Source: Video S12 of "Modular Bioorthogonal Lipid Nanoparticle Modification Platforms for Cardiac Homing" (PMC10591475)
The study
The authors coat preformed lipid nanoparticles (LNPs, roughly 100 nm) with modular membrane-binding proteins, and test how differently coated LNPs interact with cultured C2C12 myoblasts and where they go in living zebrafish larvae.

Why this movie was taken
It is one of a set filmed in the heart, dorsal aorta and caudal vein plexus. A larva 2 days after fertilization was injected in the duct of Cuvier with 2 nL (about 3 million) of 1-LNPs, which carry only the anchor module: supercharged GFP fused to SpyCatcher, with a polymer surfactant, and without the fibronectin-binding protein CshA or mCherry. Green is GFP on the coating; red is used for mCherry in this series. This is a single-panel live confocal view of the dorsal aorta. The printed clock runs from 0.00 to 30.30 s; scale bar 10 µm. The fish genotype and flow direction are not stated.

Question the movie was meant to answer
Is GFP signal from the coated LNPs visible in the dorsal aorta, and if so, what form does it take and does it move or stay in place?

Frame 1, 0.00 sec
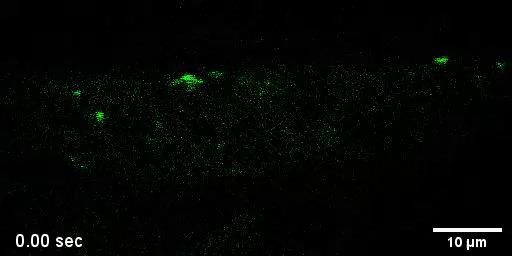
The dorsal aorta is the trunk's main artery, an endothelial tube that carries pulsing blood from the heart toward the tail. LNPs injected into the duct of Cuvier enter the venous return, pass through the heart and reach this vessel within a few beats. These LNPs carry only the GFP anchor, without fibronectin-binding CshA, so the movie tests how the anchor coat alone behaves in flowing blood: whether it keeps circulating, clusters, or sticks to the wall.

GFP is already present in the vessel in two forms. A faint, grainy haze fills a band up to about 15 µm across, plausibly the lumen. Because the haze drops off beyond the band's edges, it is probably LNPs or shed GFP protein suspended in the plasma, though autofluorescence and detector noise may contribute. Discrete bright foci, about 1 to 4 µm long, lie mostly along one margin of the band, with a few further inside. Single 100 nm particles would appear smaller, so these are probably clusters, or many particles on or in cells. In other zebrafish work, strongly cationic liposomes stick to vessel walls and weakly cationic ones aggregate in the blood (PMC7371701). Supercharged GFP could do either, but the net charge of this coat is uncertain: in a related protein coat an anionic polymer surfactant shifted the charge in the negative direction (PMC6478844).

One frame cannot separate attached foci from passing ones. Blood should clear free particles from this field in under a second or so, so foci that persist must be held in place.

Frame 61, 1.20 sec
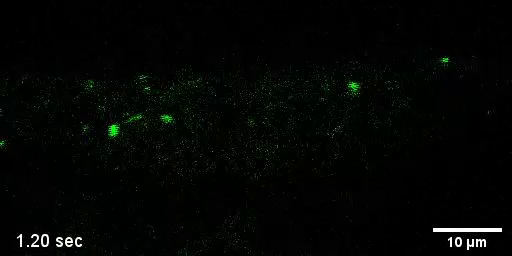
Blood is carrying most of the GFP-bearing material through the aorta, while one patch stays held at the wall. The large elongated focus seen along the margin at 0.00 s slides downstream beside the wall at about 90 to 130 µm/s and leaves the field by about 0.24 s, and those further inside are gone within 0.06 s. Different foci keep appearing at new positions across the vessel, including several bright ones at 1.20 s. Most foci are therefore in transit, probably as LNP clusters or as particles riding on blood cells; elongation may partly be motion during the scan, so their lengths are unreliable.

One small focus at the vessel margin persists throughout, shifting only about half a micrometre, which pulsing of the wall could explain. It is therefore probably attached to, or inside, an endothelial cell or a cell lying against it. It is already losing signal, by roughly a quarter in this first second, through bleaching, a small focus shift or loss of particles. With no CshA on these LNPs, its retention cannot depend on that fibronectin-binding module; electrostatic adhesion is one possibility. The faint haze persists, consistent with material dispersed in the plasma.

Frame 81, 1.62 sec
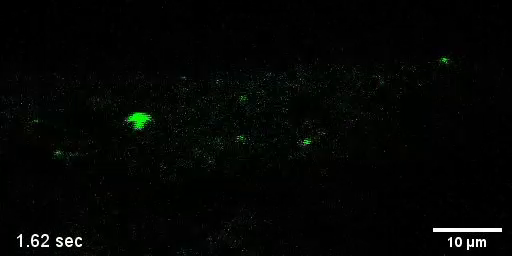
Blood is carrying GFP-bearing clusters along the aorta at a few hundred micrometres per second, and a consistent direction can now be read. One focus near the vessel margin can plausibly be followed over three successive time points (1.20 to 1.32 s), moving away from the wall-held focus by about 12 and then 18 µm per 0.06 s, or roughly 200 to 300 µm/s. The change in speed could reflect pulsatile flow, but so few samples cannot establish it.

Delivery is uneven: only faint foci pass around 1.44 s, then a bright body enters at the upstream edge at 1.50 s. It is in mid-vessel at 1.56 s, about 3 to 4 µm across, and about 25 µm farther along at 1.62 s. Two successive steps of similar length, at about 400 to 430 µm/s, make it likely that this is one body. It is probably a large LNP aggregate or a GFP-laden blood cell; tumbling or scan distortion could explain its changed shape.

The wall-held focus stays put, though it keeps dimming, and no passing cluster visibly arrests beside it.

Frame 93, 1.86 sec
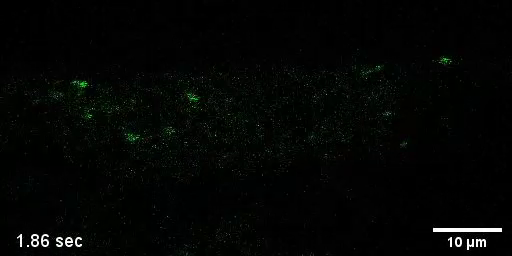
The arterial flow is slowing through this interval, probably as the pressure pulse from one heartbeat decays. The best evidence is a bright GFP-bearing cluster near the vessel margin, plausibly followed from 1.68 to 1.86 s: its successive steps shrink from about 16 to 13 to 11 µm per 0.06 s, or roughly 260 to 190 µm/s. This strengthens the earlier, tentative idea of pulsatile flow, though one track cannot define a full cardiac cycle, and drift toward the wall could also slow a particle. A cluster nearer mid-vessel probably advances about 14 µm in the last step, compared with 11 µm at the margin, as expected if blood moves fastest away from the wall.

The large body seen at 1.62 s has left by 1.68 s, fitting its estimated 400 µm/s. Smaller foci continue to arrive, several together at 1.74 s. The wall-held focus stays in place but now gives only about half its starting signal; faint material beside it at 1.80 s is gone by 1.86 s, so it shows no lasting capture of passing material.

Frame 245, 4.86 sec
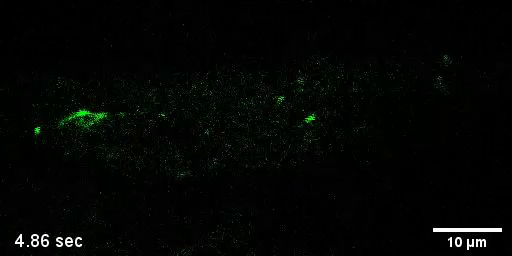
Blood keeps bringing GFP-bearing material through the aorta in uneven bursts, but one body now travels far more slowly along the wall. It appears at the margin opposite the wall-held focus at 3.72 s and creeps downstream at about 30 to 50 µm/s until 4.20 s, then speeds up as it moves off the wall. Between 4.08 and 4.14 s a mid-vessel focus plausibly covers about 20 µm (330 µm/s), so the stream itself has not stopped. Slow blood next to the endothelium explains much of this lag; brief, weak contact with the wall could add to it, but the body is not captured. Other foci come and go, several together around 2.88 and 4.38 s and few at 3.36 s.

The largest, at 4.86 s, is an arched body about 7 µm long, brighter along one edge than within. That could be LNPs coating one side of a blood cell, or a loose aggregate stretched by movement during the scan; its shape alone cannot decide.

The wall-held focus stays put but has faded to about a fifth of its starting signal. A tissue patch outside the vessel has not dimmed in the same way, so the fading is local: bleaching of the held GFP, a small shift out of focus or particle loss could explain it. The haze persists, consistent with a dispersed pool still circulating.

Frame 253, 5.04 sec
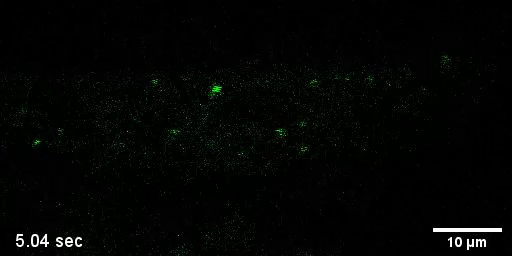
Blood is sweeping GFP-bearing bodies along the aorta in a layered stream, faster in mid-vessel than beside the wall. From 4.86 to 4.92 s, two inner foci plausibly shift together by about 20 µm, or roughly 330 µm/s, while one nearer the margin advances about 15 µm. From 4.98 to 5.04 s, an inner focus moves about 16 µm, a bright one closer to the margin about 15 µm, and a faint one at the margin about 11 µm. This repeats the earlier lag near the wall and fits viscous drag there. The smaller inner step may reflect falling pressure between beats, but the pairings are inferred from spacing and brightness.

The arched body is gone by 4.92 s, so it was in transit, whether cell or aggregate. Several small foci have arrived by 5.04 s, probably lighter clusters.

The wall-held focus remains without further clear dimming, so its earlier fading need not mean particle loss. Faint material beside it at 4.86 s does not stay.

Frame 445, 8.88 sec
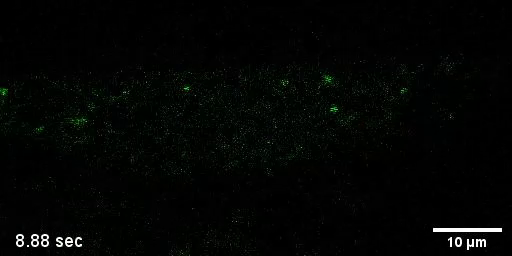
The aorta remains a conduit for GFP-bearing material rather than a site of visible accumulation. A bright, arched body slides along the same margin as the wall-held focus from 6.06 to 6.36 s: its speed rises from about 70 to 170 µm/s and then falls to about 130 µm/s. That rise and fall would fit a heartbeat's pressure pulse, though a changing distance from the wall could contribute. It keeps its arched form for several time points, so this shape is not merely a single-scan distortion. A body near the opposite margin at 8.22 s also moves on within the next 0.06 to 0.12 s, so being close to the endothelium does not by itself mean capture.

At 7.62 s, one body has a compact bright part beside a fainter patch, fitting either a loose LNP aggregate or a cell unevenly coated with particles. By 8.88 s the aorta carries several smaller foci, showing that the circulating load is still mixed.

The wall-held focus stays in place but is fainter and more diffuse at 8.88 s, at roughly a tenth of its starting signal, probably from a focus shift, bleaching or gradual loss. Faint patches outside the vessel also persist; they could be tissue autofluorescence and need not be escaped LNPs.

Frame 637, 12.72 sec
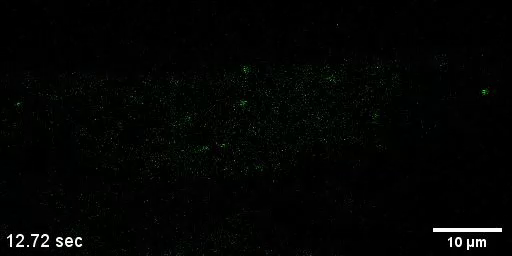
The aorta is still carrying a mixed, intermittent load of GFP-bearing material, and still gains no new bright deposits. Two bright foci pass at 10.14 s. A compact body with a thin strand and fainter patch beside it at 12.06 s, probably a loose LNP aggregate or an unevenly coated cell, crosses the vessel at about 180 to 250 µm/s. An elongated patch along the same margin as the wall-held focus at 12.06 s also moves on at once, at roughly 200 µm/s, so it was not captured.

A second body then slides along that margin much more slowly. From 12.24 to 12.42 s it advances at only about 70 µm/s, flattened against the wall and brighter on its wall-facing edge, and it leaves by 12.66 s. The sluggish layer beside the endothelium could account for this speed, with or without light contact.

The wall-held focus is weak and close to the noise, displaced by about a micrometre. Passing bodies remain bright, so detection has not failed generally; bleaching would dim a held focus while flow keeps renewing the circulating pool, though a focus shift also fits.

At 10.14 s the haze has a darker, roughly cell-sized gap, possibly a red cell excluding GFP-bearing plasma, but noise makes this tentative.

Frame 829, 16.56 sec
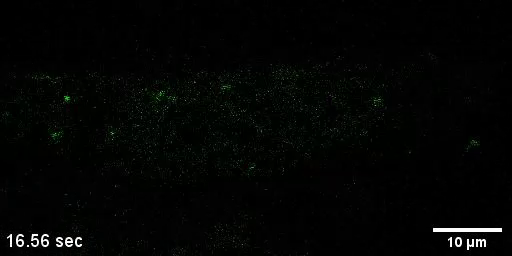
The aorta passes from a burst of heavily loaded bodies to a near-empty lull and back, without gaining a lasting deposit. Two large GFP-bearing bodies are present at 13.38 s, one compact and one stretched along the same margin as the wall-held focus, and both have moved on by 13.44 s. Another large body enters from upstream and can plausibly be followed from 13.74 to 13.98 s at about 170 to 250 µm/s, so it is not the compact body of 13.38 s. At least six smaller foci accompany it, while 15.90 s shows almost none and several small ones are back by 16.56 s. The unevenness probably reflects scarce, randomly spaced clusters or loaded cells, since it shows no clear link to individual heartbeats here.

The haze remains at 15.90 s, so it is not simply glare from bright bodies, though autofluorescence is still possible. The wall-held focus is now barely above noise. A bright focus near its site at 13.98 s has plausibly moved about 12 µm downstream by 14.04 s, so it was passing rather than captured.

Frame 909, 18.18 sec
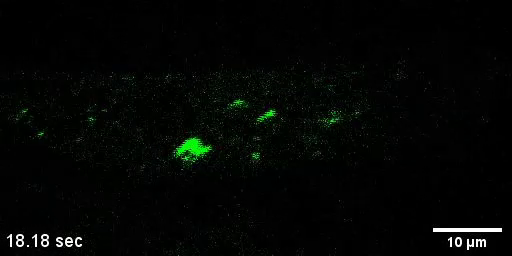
The aorta is still flushing GFP-bearing material through, but one body nearly stops at the wall before the flow takes it away. It comes in along the margin opposite the wall-held site at 17.28 s, slows from about 100 to 30 µm/s as it nears the wall, and then creeps only about 6 µm from 17.52 to 17.88 s, roughly 10 to 30 µm/s. It then lifts off and speeds up to about 60 µm/s, leaving that site by 18.00 s. A mid-vessel focus covers about 14 µm per 0.06 s at the same time (230 µm/s), so the stream had not paused. This creep is slower than nearness to the wall would readily explain, so brief, weak contact with the endothelium or its sugar coat is likely; the body's release shows that it did not become firm adhesion.

The load also changes within a fraction of a second. Only a few foci are present at 16.80 and 17.10 s, about ten small ones span the vessel at 17.34 s, and by 18.18 s a body about 5 µm long has arrived among smaller foci. It is domed, with a fainter underside, recalling the arched body at 4.86 s; LNPs coating one side of a blood cell would explain this, but so would an irregular aggregate.

The wall-held site gives only intermittent, noise-level signal, so continued retention there can no longer be confirmed.

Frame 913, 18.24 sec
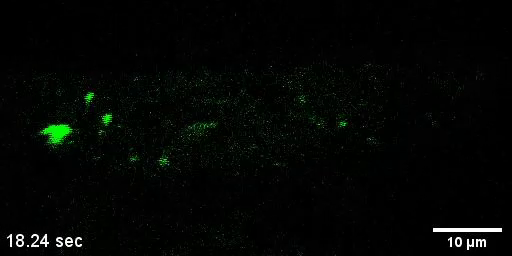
Arterial flow carries a whole group of GFP-bearing bodies downstream together, and their arrangement makes this one of the clearer views of the aorta's velocity profile. Between 18.18 and 18.24 s, the large body moves about 20 µm (roughly 330 µm/s). The two bright foci in mid-vessel plausibly advance 22 and 23 µm (360 to 390 µm/s), while a focus near the margin probably moves only about 13 µm (220 µm/s). This graded lag toward the wall supports the earlier evidence of viscous drag.

The large body loses its domed outline and becomes filled and tapered, shifting about 2 µm toward mid-vessel. Shear probably tumbles it, although scan distortion could contribute; a one-sidedly coated cell and an irregular LNP aggregate both remain possible.

The faint foci ahead of the group have left, and no bright focus stays in place, so this group shows transport without visible capture.

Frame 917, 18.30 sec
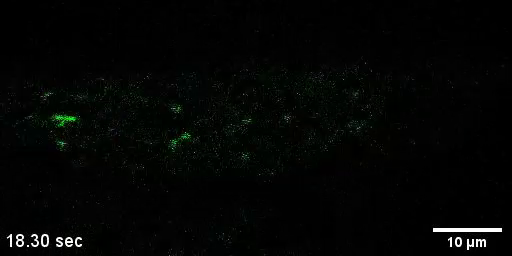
Blood has carried the heavily loaded group out of view, leaving a sparser stream of smaller bodies. The large body and the two bright mid-vessel foci are gone, as expected after another step of about 20 µm, so none of them was caught at the wall here.

The faint elongated streak at 18.24 s plausibly becomes the brighter, forked streak now about 20 µm downstream (roughly 330 µm/s). If so, it probably rose or sank into the focal plane or tumbled, and did not gain particles in 0.06 s. Brightness is therefore a poor guide to LNP load, so faint foci I earlier called lighter clusters may partly be out of focus. A mid-vessel focus may have moved about 23 µm, and one nearer the margin about 18 µm. These tentative pairings fit the same wall lag, with no clear slowing yet.

The grainy haze remains, and no new focus has stayed in place.

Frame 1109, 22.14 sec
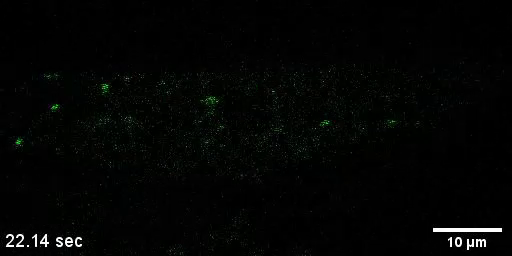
The circulating load stays mixed and intermittent, and one body is briefly held at the wall and then let go. At the margin opposite the original wall-held site, it slows as it approaches, advances only about 1 µm between 19.74 and 19.98 s, and then moves off at about 40 to 75 µm/s. It probably slows again near that margin from 20.22 to 20.34 s before drifting on. Over the same moments a bright mid-vessel focus covers about 14 µm in 0.06 s (240 µm/s), and another slides along the opposite wall at 65 to 120 µm/s, so flow continued. Nearness to the wall alone would hardly give a near-stop, so weak, short-lived contact with the endothelium is likely. These LNPs lack CshA, so the contact would not need it.

Elsewhere bodies simply pass. The forked streak has left by 18.96 s, when two other bright compact bodies and several weaker foci are present. About ten small foci lie near both margins and within the lumen at 19.62 s, only one stands out at 20.88 s, and several are back by 22.14 s. They are probably successive clusters or particle-bearing cells, and no focus remains fixed.

The haze still fills the lumen at 20.88 s, supporting a dispersed component separate from the bright bodies, though autofluorescence remains possible.

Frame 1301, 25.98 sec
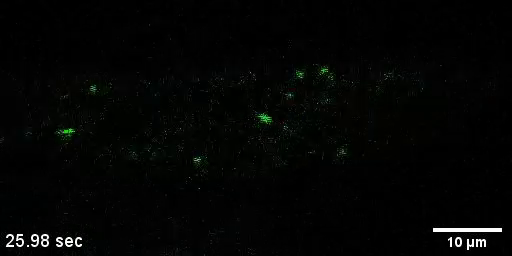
The heart is still pumping GFP-bearing bodies through the aorta, with a quiet spell followed by two loaded moments. One bright compact body passes mid-vessel at 22.80 s. At 24.72 s two bright bodies appear among fainter ones, at 25.38 s there are almost none, and at 25.98 s about seven foci.

A weak focus shows another brief slowdown at the margin opposite the original wall-held site. From 23.64 s its steps shrink from about 65 to under 10 µm/s, it hardly advances from 23.82 to 23.94 s, and it has left that spot by 24.00 s. A mid-vessel focus covers about 14 µm in 0.06 s meanwhile, so the wall, and not a pause in the heartbeat, is probably slowing it. No bright focus stays in place, so lasting new adhesion is still not seen.

Bright bodies this late argue against rapid clearance. Blood probably circuits a larva of this age within seconds to tens of seconds, so some may be returning through the veins and heart. In other zebrafish work, scavenging endothelium and blood-resident macrophages of the tail take up many nanoparticles (PMC7371701), so little aortic deposition need not mean little uptake elsewhere.

The haze looks thinner at 25.98 s, but one noisy frame cannot show that the dispersed pool is falling.

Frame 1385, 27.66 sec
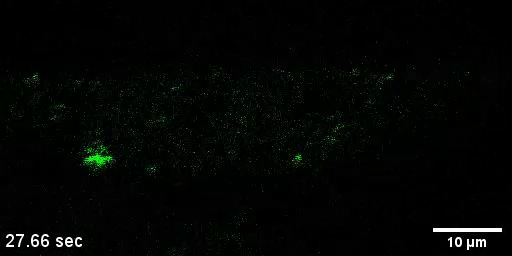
The aorta is still delivering GFP-bearing material in a mixed, uneven stream, ending with another heavily loaded body. One bright compact body lags along the margin opposite the original wall-held site from 26.46 to 26.76 s: it slows to about 50 µm/s between 26.52 and 26.58 s, then gains speed to about 100 µm/s as it leaves the wall. It is never held in place, so slow blood near the endothelium could be enough to explain it. Two foci joined by fainter material pass along the other margin at 26.58 s, perhaps a loose LNP aggregate. Many small foci are spread across the lumen at 26.82 s, and few stand out at 27.12 s.

At 27.66 s a body about 4 µm wide has a dense band with a diffuse cap on its mid-vessel side. It can plausibly be followed from upstream since 27.54 s at about 280 to 370 µm/s, so it is not the bright body seen at 27.42 s, which was already near the downstream edge. Like the earlier domed bodies, it could be an unevenly coated cell or an LNP aggregate.

The haze fills the lumen again from 26.28 s, so its thinning at 25.98 s was not lasting depletion of the dispersed pool.

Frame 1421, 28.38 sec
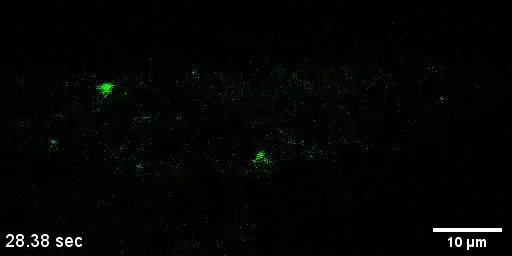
The heart is still pushing GFP-bearing bodies through the aorta, and flow probably slows again at the end of this interval. The dense body with the diffuse cap has gone by 27.78 s, so it was not captured. Smaller foci follow, then mostly faint ones at 28.02 s, before brighter bodies return.

One body near the margin can be followed at every step from 28.14 to 28.38 s. Its steps shrink from about 20 and 18 µm to 11 and 10 µm per 0.06 s, or roughly 330 to 160 µm/s. This fits pressure decaying after a beat, although drift toward the wall could add to it. Its outline also changes from elongated to compact, probably through tumbling or scan distortion.

Near the opposite margin, foci at 28.26 and 28.38 s lie about 2 µm apart, but neither is there at 28.32 s, so they are separate passers and not one arrested particle. The haze thins by 28.38 s, as it did temporarily at 25.98 s, so this need not mean clearance.

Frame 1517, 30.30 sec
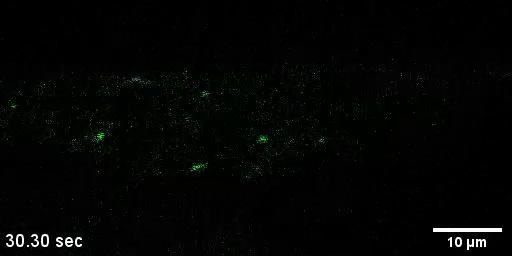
The aorta ends the movie as it began, a conduit carrying a mixed load of GFP-bearing material with no visible lasting new deposit. At 29.70 s two bright bodies travel with smaller foci and a broken arc about 6 µm wide near one margin. The arc's dim interior fits LNPs coating part of a blood cell's surface, though a loose aggregate or neighbouring clusters could look similar. The two bright bodies had advanced about 21 µm in the previous 0.06 s (350 µm/s).

One body then slides along the same margin as the original wall-held site from 29.76 to 30.24 s at only about 55 µm/s, slightly elongated against the wall. It never stops, so the slow layer of blood beside the endothelium could explain its speed, with or without weak contact. Several small foci span the lumen at 30.00 s and about five at 30.30 s. Foci at 29.70 and 30.30 s lie only about 1.5 µm apart, but that site is empty at 30.00 s, so they are probably separate passers.

The haze still fills the lumen at 30.00 s, so its thinning at 28.38 s was temporary. Overall, the anchor-only coat is seen mostly in transit, with a few bodies slowed at the wall and released; the single early wall-held focus faded beyond confirmation. GFP reports the coat, so intact LNPs, lipid-free protein, and weak adhesion outside this focal plane remain unresolved.

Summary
The heart pumps blood through the dorsal aorta, an endothelial tube that here carries GFP-bearing material in two forms: a grainy haze across the lumen, probably dispersed LNPs or shed GFP protein, and brighter bodies about 1 to 7 µm long, probably LNP clusters or particle-bearing blood cells. Most bodies move in one direction at about 200 to 400 µm/s, within the range reported for red cells in main trunk vessels at 24 to 28 hours (PMC8589177). Bodies slow in some stretches (1.68 to 1.86 s, 28.14 to 28.38 s), and the haze in the lumen, but not the tissue beside it, brightens about 1.5 times a second; both fit a heartbeat. Bodies near the wall lag those in mid-vessel, as viscous drag predicts, and several creep along it at 30 to 70 µm/s (3.72, 12.24, 29.76 s). Three nearly stop, below about 20 µm/s for 0.1 to 0.3 s, and are then released (17.70, 19.74, 23.82 s). One small focus held its place at the margin from the start, halved in brightness by about 2 s and was lost in noise by 16 to 18 s. Bright bodies still passed at 30.30 s, with no sustained fall in their number, and no lasting new deposit was seen.

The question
Yes: GFP signal is visible in the aorta throughout, as a faint haze and discrete bright bodies. The movie answers clearly that most bright bodies move, since many can be followed from one time point to the next. Retention is answered only partly. One wall focus stayed in place early and faded, through loss, bleaching or a focus shift, and a few other bodies paused at the wall but left. The haze cannot be tracked and may include autofluorescence, as no uninjected control is shown. GFP marks the coat, so intact LNPs are not proven.

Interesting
A few bodies slow almost to a stop at the wall while mid-vessel blood still moves at about 230 to 240 µm/s. This suggests weak, short-lived contact with the endothelium without CshA. Confidence is high for the slowing, low to moderate for contact, because one plane cannot show the true distance to the wall. Faster volume imaging with an endothelial reporter, comparing coats of different charge, would test it.

Bodies far larger than 100 nm recur from start to finish. In other zebrafish work, weakly cationic liposomes aggregate in the blood (PMC7371701), and the supercharged anchor might do the same, but its surfactant may offset its charge, and clusters may have been injected. Confidence is moderate that multi-particle bodies exist, low on cause. Particle sizing before and after plasma exposure, plus a lipid dye to check that GFP and lipid travel together, would help.

Some large bodies have a bright edge and dim interior (4.86 s, 18.18 s, the broken arc at 29.70 s), and arched bodies at 6.06 and 12.24 s kept that form over several time points. LNPs may coat blood cells, which would then carry them around the body. Confidence is low to moderate, because aggregates can look similar. Red-cell and macrophage reporter lines would test it.

